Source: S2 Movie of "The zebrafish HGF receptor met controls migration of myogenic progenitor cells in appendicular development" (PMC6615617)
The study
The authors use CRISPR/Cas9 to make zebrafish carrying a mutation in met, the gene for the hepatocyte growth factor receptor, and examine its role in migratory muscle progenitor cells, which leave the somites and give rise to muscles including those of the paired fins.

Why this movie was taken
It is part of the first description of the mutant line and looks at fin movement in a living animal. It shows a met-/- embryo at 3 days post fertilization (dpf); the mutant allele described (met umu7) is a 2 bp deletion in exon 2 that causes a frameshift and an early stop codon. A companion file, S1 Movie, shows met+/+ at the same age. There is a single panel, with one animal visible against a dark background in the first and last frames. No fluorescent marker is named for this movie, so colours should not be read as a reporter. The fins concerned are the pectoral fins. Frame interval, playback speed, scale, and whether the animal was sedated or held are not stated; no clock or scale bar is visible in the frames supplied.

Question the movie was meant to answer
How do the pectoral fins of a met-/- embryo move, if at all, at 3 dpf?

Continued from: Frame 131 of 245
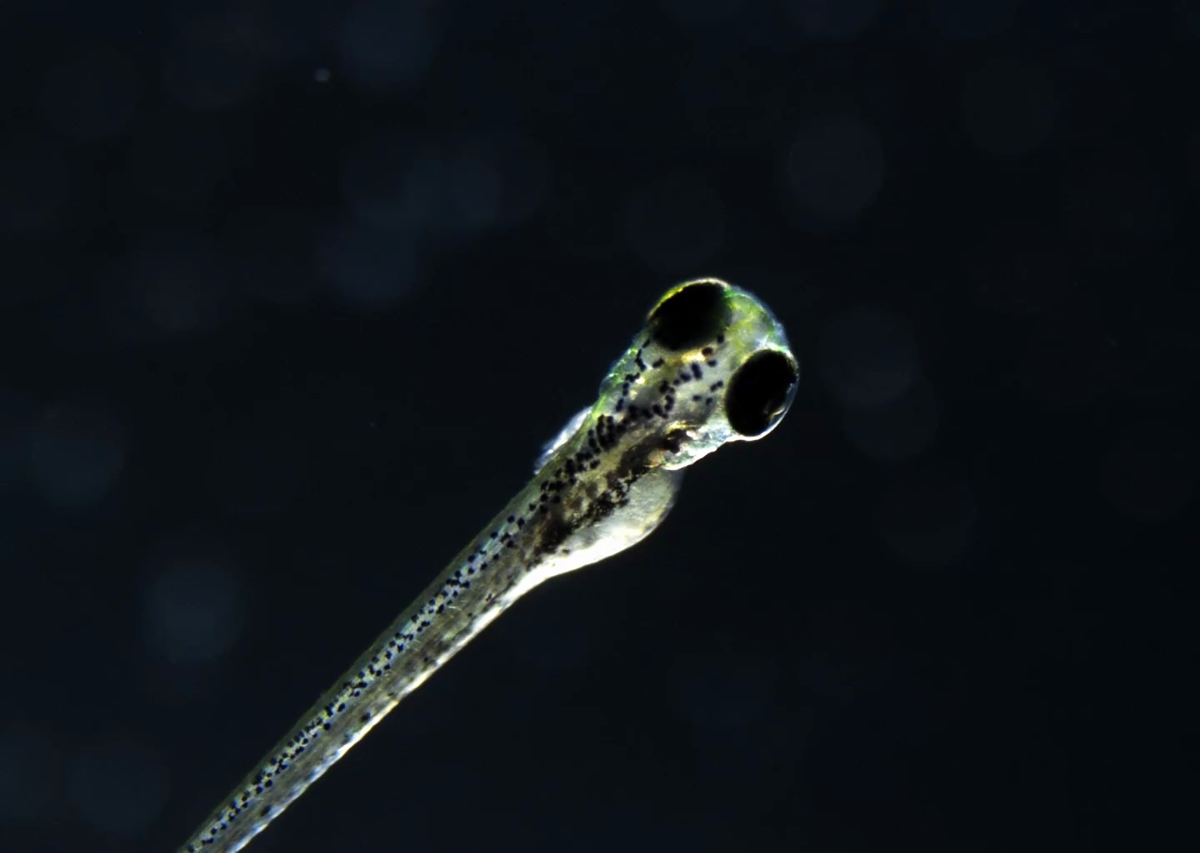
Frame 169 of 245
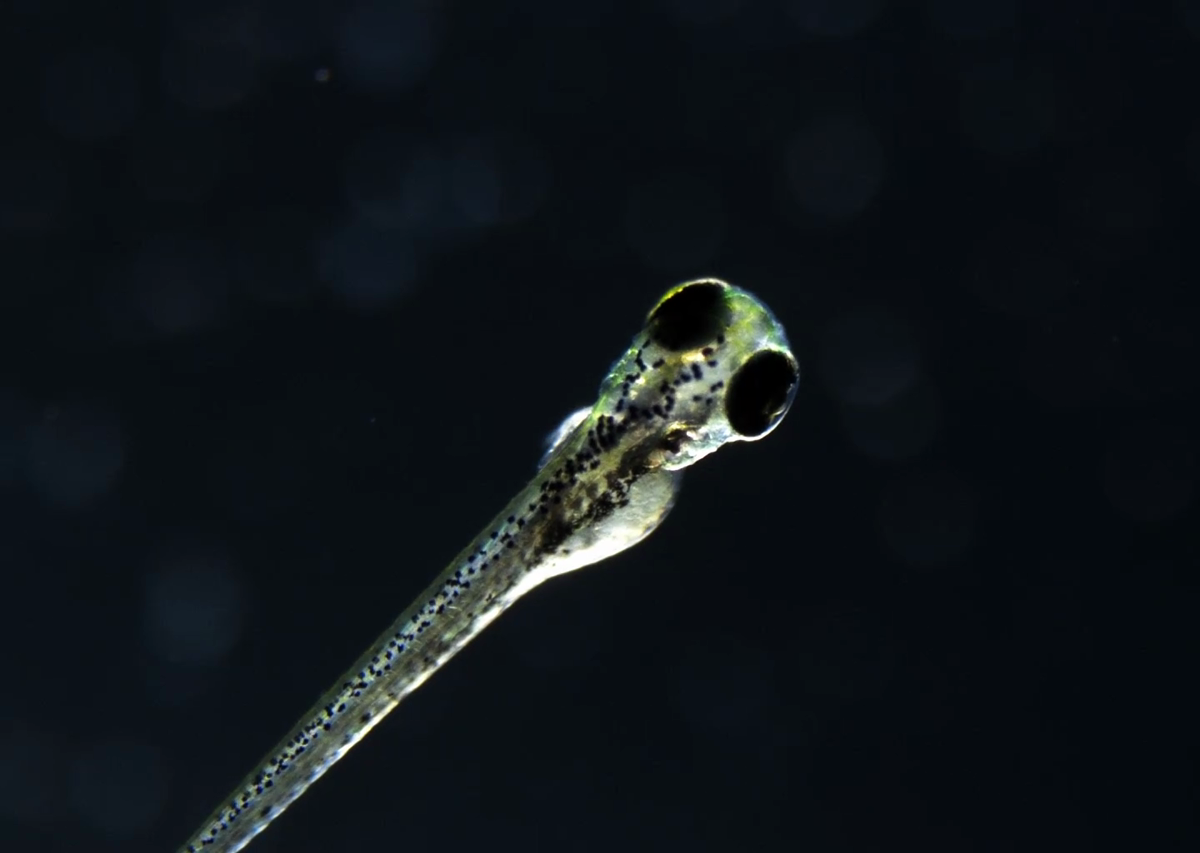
The near pectoral fin keeps up its shallow flutter with no sign of tiring: its rim closes toward the flank through frames 164 and 165, swings out at 166, flattens again through 167 and 168, and is open at 169. The rhythm of about three frames and the small excursion match the earlier strokes, while head, trunk and yolk stay within about 2% of an eye length, so whatever drives the fin acts on it locally.

A regular rhythm beside the pericardium could in principle be the heartbeat nudging the fin, but the same fin showed no such pulsing while extended at the start. Rhythmic contraction of residual fin muscle and flutter in a current both remain possible. A small particle off the flank has shifted only about a tenth of an eye length in the 50 frames up to 151, so there is no strong steady flow at that spot, though water next to the skin or at another depth could still be moving. If muscle is responsible, some progenitors reached the bud without functional zygotic Met, but this movie cannot show the muscle. The other fin is still hidden.

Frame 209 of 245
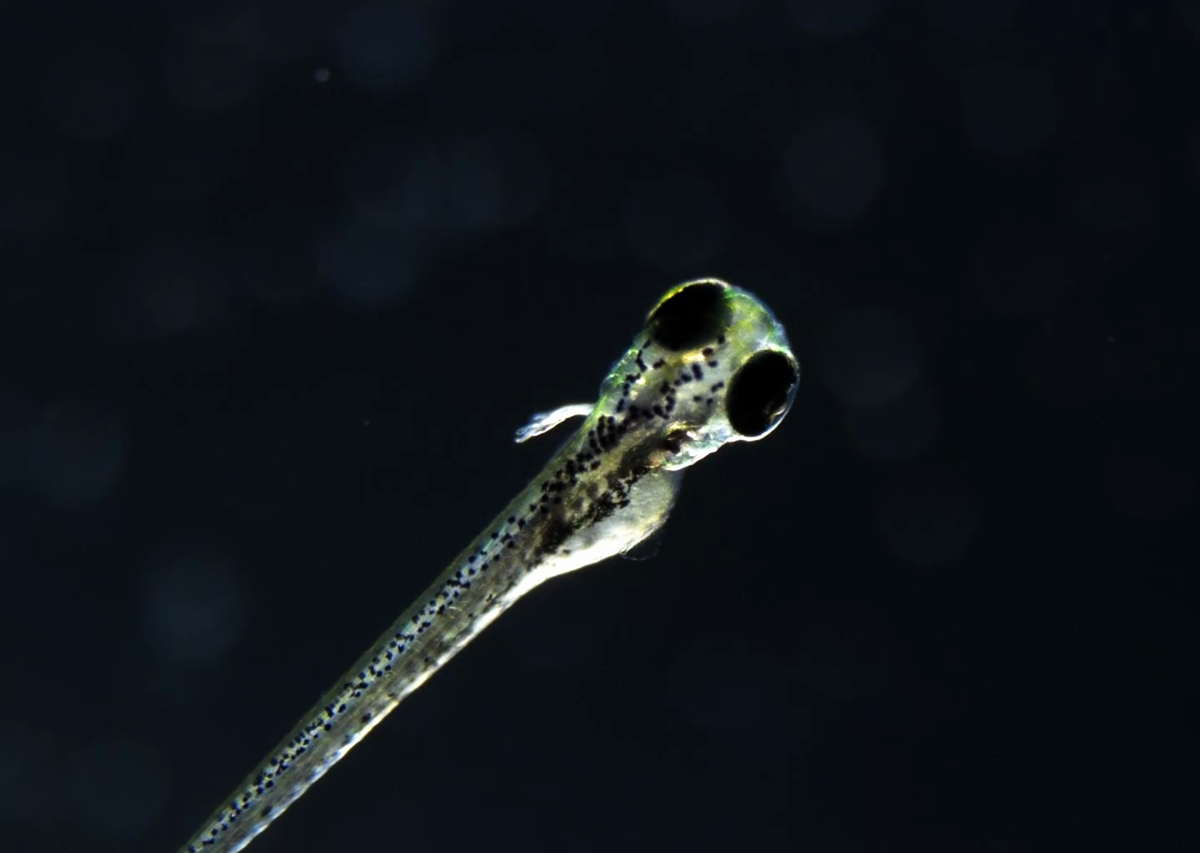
The flutter stops and both fins open again without beating. The near pectoral fin keeps fluttering until about frame 195, then swings out in one smooth movement that is fast at first and steadily slower, from under 10° to about 24° from the flank by frame 204 and about 27° by 209. The thin fold beside the yolk comes back into view from about frame 204 although head and trunk have barely moved. The second fin had therefore been folded in, rather than hidden by body roll.

A single decelerating opening with no overshoot or stroke is what an elastic fin does when the force holding it down is released. That force could be adductor muscle relaxing or a current dying away. The opening itself need not involve abductor muscle. Both fins open within about ten frames of each other; the later appearance of the second may only mean that it had to clear the yolk. The spread posture thus looks like the fin's mechanical rest position, and it says little about whether the muscle is present.

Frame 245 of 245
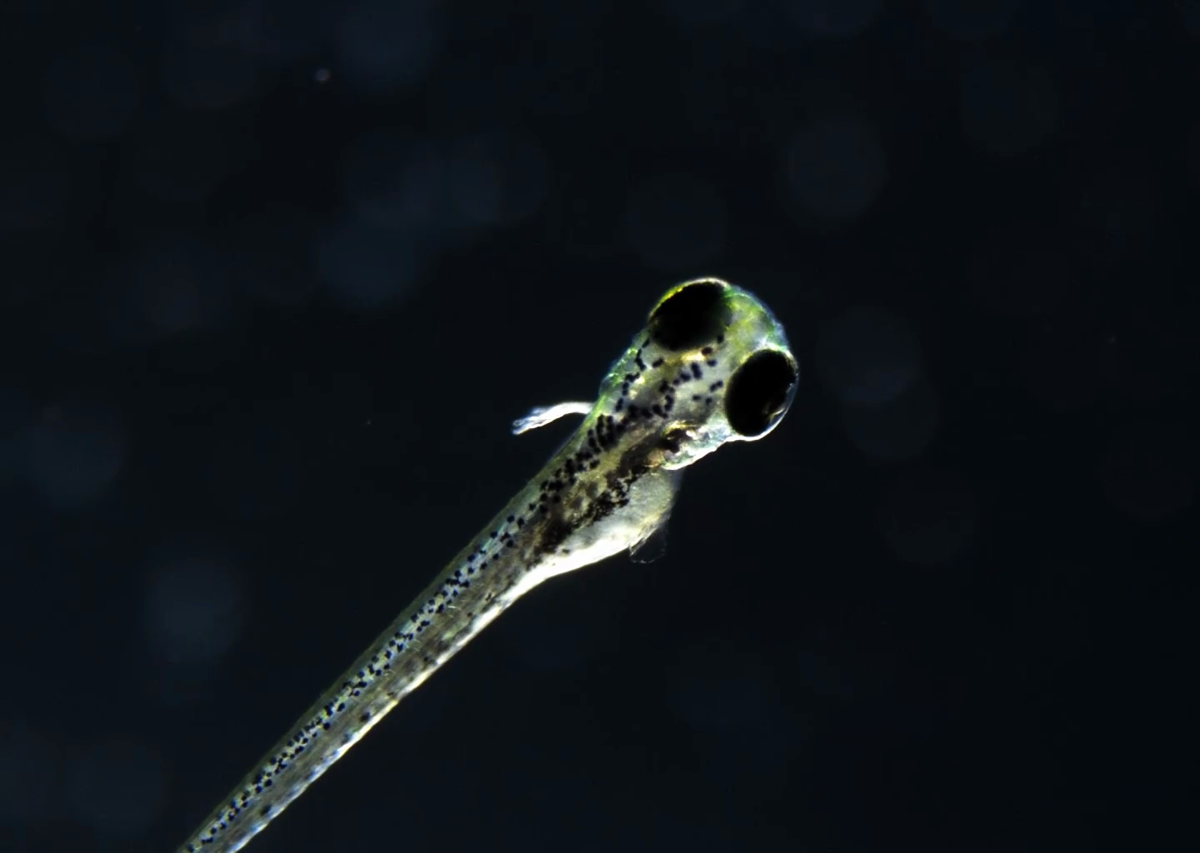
The met-/- embryo ends the movie with both fins spread and not beating. The near pectoral fin goes on opening, ever more slowly, from about 27° at frame 209 to about 32° from the flank, close to the 37° it held at the start, and the fold beside the yolk also stands out a little more. This slow creep on both sides fits viscoelastic recoil of skeletal disc and fin folds toward rest, although weak abductor tone could do the same.

From about frame 225 to 241 the body rocks again from side to side, by about 5% of an eye length and every five to six frames. The distant particle stays still, the trunk does not bend and the fins simply ride along, so this may be another knock ringing through a held body, or weak tail activity outside the field. Either way it draws no fin stroke. Flow over passive fins, or tonic adductor contraction with small strokes, could each have produced the earlier folding and flutter. No wide, alternating, clearly self-powered stroke has appeared, and muscle labelling would be needed to tell absent from reduced fin muscle.

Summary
Pectoral fins combine a locally built bud with muscle from somite progenitors that, in other work, migrate under HGF–Met guidance (PMC6004694). This met-/- embryo formed its fins, so outgrowth did not need zygotic Met. Fin muscle is not visible. Frame interval is unknown, so times are frame numbers.

From 1 to 33 the embryo rested with its near fin spread at about 37° from the flank. From 34 to 53 a distant particle jumped in steps and the body followed, head first and rear later, so the dish or mount was probably moved and the fins rode passively. The body then rang like a knocked spring, with a period of five to six frames, and settled by about 80. At 57–60, while it was still ringing, both fins folded against the body. The near fin stayed folded, fluttering shallowly every three to four frames, until about 195. It then opened in one smooth, slowing movement, and the far fin reappeared from about 204. Neither beat again, although the body rocked weakly at 225–241.

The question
The movie answers this partly. The fins of this met-/- embryo move relative to its body, but only by folding in together (57–60), by a shallow flutter of the near fin (about 62–195), and by a slow spring back to rest (from about 196). No wide or alternating stroke appeared in any part of the movie, including during and after the jerks. The met+/+ companion differs sharply: after its dish is shifted, both fins sweep widely, blurred by their speed and out of step with each other, then rest spread. Reduced or absent fin drive therefore fits, with one animal per genotype and disturbances of different size. The folding and flutter could come from residual adductor muscle or from water pressing muscle-less fins. A small particle off the flank lay in nearly the same place at 101 and 151, during flutter, and at 211, after it, which argues against a strong steady current there but not next to the skin. Active beating is neither proved nor excluded.

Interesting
1. The near fin returned to about 32° by 245, opening half the way within roughly ten frames and then creeping. Skeletal disc and fold stiffness may set the spread posture without muscle tone (moderate confidence). Compare anaesthetised met+/+ and met-/- fins after deflecting them gently.

2. The near fin's outer fold looks crumpled at rest, but the resting met+/+ fin also has a frilled rim, so this is probably normal at this age or a result of handling, not a sign of lost muscle (moderate confidence). In the companion time-lapses to 72 hpf, the dense pax3a:EGFP-positive cell mass that is probably fin muscle covers only about a quarter of the wild-type area in met-/- (one embryo each, scale not stated). A small remnant could power a weak stroke. Image muscle myosin and fin beating in the same animals.

3. Body rocking at 54–80 and 225–241 shares one period, about 5.6 frames, and the first episode decays smoothly after the dish stops. This suggests ringing of a held body or sloshing water (moderate confidence), and the fin flutter, at about three frames, does not follow it. High-speed imaging with tracer beads, before and after neuromuscular blockade, would separate muscle drive from flow.

